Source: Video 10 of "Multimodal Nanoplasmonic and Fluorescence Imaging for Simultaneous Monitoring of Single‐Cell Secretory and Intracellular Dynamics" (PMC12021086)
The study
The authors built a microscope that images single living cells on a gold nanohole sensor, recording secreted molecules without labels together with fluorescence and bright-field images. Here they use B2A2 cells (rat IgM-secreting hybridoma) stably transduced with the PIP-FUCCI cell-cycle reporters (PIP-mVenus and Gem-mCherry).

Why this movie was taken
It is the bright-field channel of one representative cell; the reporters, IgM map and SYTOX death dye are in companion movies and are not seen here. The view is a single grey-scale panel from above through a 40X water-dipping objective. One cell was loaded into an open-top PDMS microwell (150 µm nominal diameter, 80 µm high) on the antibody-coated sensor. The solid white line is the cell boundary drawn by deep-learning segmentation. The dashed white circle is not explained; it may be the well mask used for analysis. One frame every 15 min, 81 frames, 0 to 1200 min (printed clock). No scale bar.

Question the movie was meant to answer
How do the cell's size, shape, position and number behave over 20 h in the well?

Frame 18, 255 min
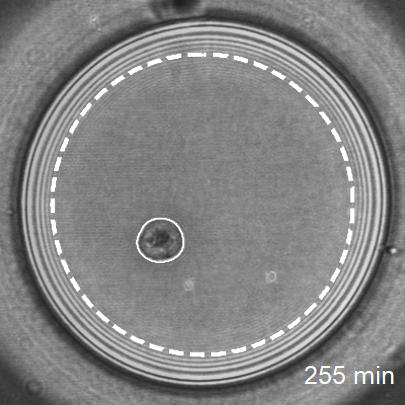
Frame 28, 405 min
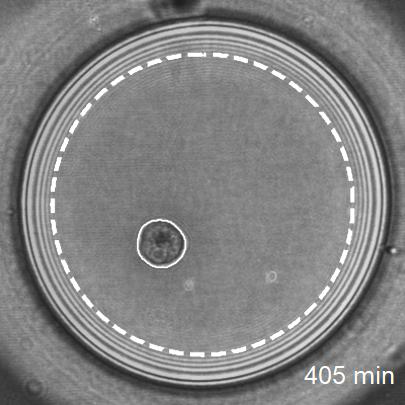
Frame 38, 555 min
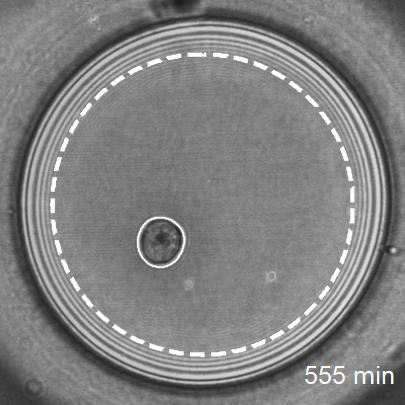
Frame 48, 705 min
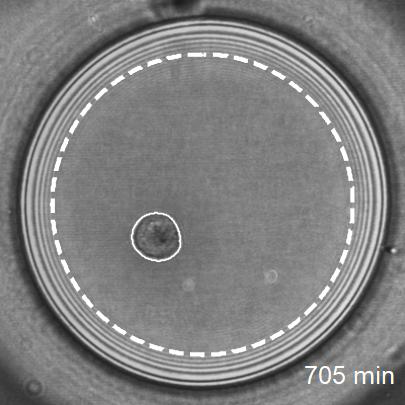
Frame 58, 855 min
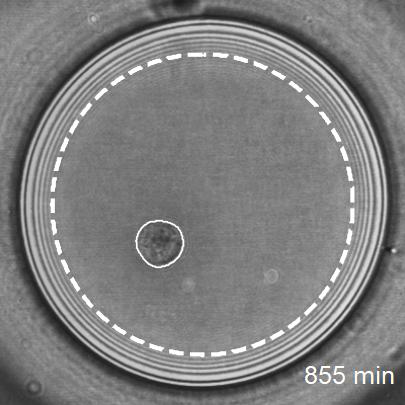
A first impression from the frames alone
A diffuse shade seems to build up around the cell, so bright-field itself may be recording captured IgM. Frames: at 0 min the floor around the cell is about as bright as the rest of the well. From about 135-195 min, and more clearly after about 400 min, a soft, slightly darker zone seems to surround the cell, reaching well past its outline and staying in place while the cell wobbles. I judged this by eye. Established: bound protein shifts the resonance of a plasmonic nanohole film and so changes its transmission at some wavelengths, and the companion IgM map of this cell is faint at 105 min and bright by 405 min. Inference: the shade may be secreted IgM filling capture sites. If so, the bright-field channel carries secretion information, and the changing local background could also bias the segmentation line outward. Uneven lamp drift, defocused cell shadow and existing floor mottling are real alternatives.

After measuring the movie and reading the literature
Captured antibody darkens the floor around the cell
The dark haze that grows around this antibody-secreting cell is real and is very probably its captured antibody, because the "bright-field" picture appears to be one of the near-infrared sensor images from which the paper computes its secretion map.

The cell sits on a gold film full of nanoholes coated with anti-IgM. The first reader saw a faint dark haze grow around it and guessed that it was captured IgM. What could not be tested comes first: no movie of an empty, antibody-free or non-secreting well is supplied, and the panel's wavelength is not printed. The pixels show a growing halo; they cannot name the molecule.

The halo is real. Dividing each frame by the first shows it centred on the cell. On floor the cell never covered, shade at 6-12 px grows from 0.4 % at 60 min to 4.7 % at 405 min and about 6 % from 600 min. Further floor darkens later and less, with half-rise moving from 300 to 600 min. Patches across the well stay near zero. The halo does not follow the cell's wobble, early or late, in a test that detects an injected moving shadow. A small cell shadow does exist at frame 1, and the cell side is already 0.4 % darker at frame 2.

The halo matches the IgM map in the one cell compared: r 0.86-0.97 in lit pixels from frame 10, but only 0.45 at frame 8. Rotating the halo abolishes the match. Time courses agree (r 0.99), but both simply rise, and single-frame steps agree weakly (r 0.25). Near-cell darkening recurs in 3 of 3 other bright-field movies, clearly in the 2 IgM cells (13.7 and 7.9 %) and weakly in the IL-12 cell (2.6 %).

This agreement is not independent proof. The paper says pixel intensities serve both secretion mapping and bright-field imaging, and builds the map by subtracting frame 1 at 850 and 875 nm, with 850 nm falling on binding. The panel is therefore probably the 850 nm image, compared largely with itself. That the material is IgM rests on the authors' controls, read as text only.

The fear that the halo drags the outline outward was not borne out in this cell, though shifts below 1-2 px are untested.

The paper plots this signal for this cell (Fig 4a,e). The nearest earlier paper, PMC10365996, already used one LED and camera for optical and plasmonic imaging. One processing caveat remains: the map is cut along an arc while raw shade continues, which the Methods' mask probably explains. The finding is real, correctly explained and already known to its authors.

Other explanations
1. Optical shadow of the cell: a small one exists at frame 1 (about 3 % at 6-10 px), but a growing shadow tied to the cell is excluded by injection tests in both early and late windows. About 3 % as main cause.
2. Lamp drift or uneven illumination: explains some well-wide dimming; the rim ring may be drift or focus. Far-side patches stay near 0. About 1 %.
3. Floor mottling: removed by dividing by frame 1. Under 1 %.
4. Other secreted or shed material, or non-specific adsorption: not separable in these pixels. The paper reports negligible signal for B2A2 without antibody (n = 40) and THP-1 (n = 30) against n = 50 test cells; read in text and legend only. About 5 % as a major part.
5. Halo pushes the outline outward: not seen in 1 of 1 cell; the dark edge stays about 4-6 px inside the line from 0-60 to 900-1200 min. No injected-bias test was done, and the thick line would hide shifts below 1-2 px, so a small bias is untested.

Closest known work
PMC12021086 (source, opened): same signal and same cell, processed into the IgM map; it only does not point out the raw halo.
PMC10365996 (Nat Biomed Eng 2023, opened): nearest earlier work. Nanohole film, hybridoma IgG, one LED, camera and objective used for both optical and plasmonic imaging, with maps of intensity change around single cells. Differs in analyte (IgG on protein A/G), inverted single-LED layout and no fluorescence. Left as new: nothing biological.
PMC12697793 (opened, keyword passages only): aptamer gold nanostructure array; no bright-field halo passage found.
PMC11425908 (not opened, abstract only): tumoroid secretion by nanoplasmonic spectroscopic imaging.

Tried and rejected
Outlines from the main movie failed in some frames (areas of 37-86 px), so masks were taken from the IgM movie. First injection run crashed; redone. Video 18 was opened hoping for the dividing cell's IgM map but is SYTOX, so the division plateau was not compared. Outward segmentation bias looked for and not found. Searches for a halo seen in transmitted light returned only the 2023 paper as relevant. Corrected from my first draft: the early cell-side patch in a check was limited to more than 6 px after all.

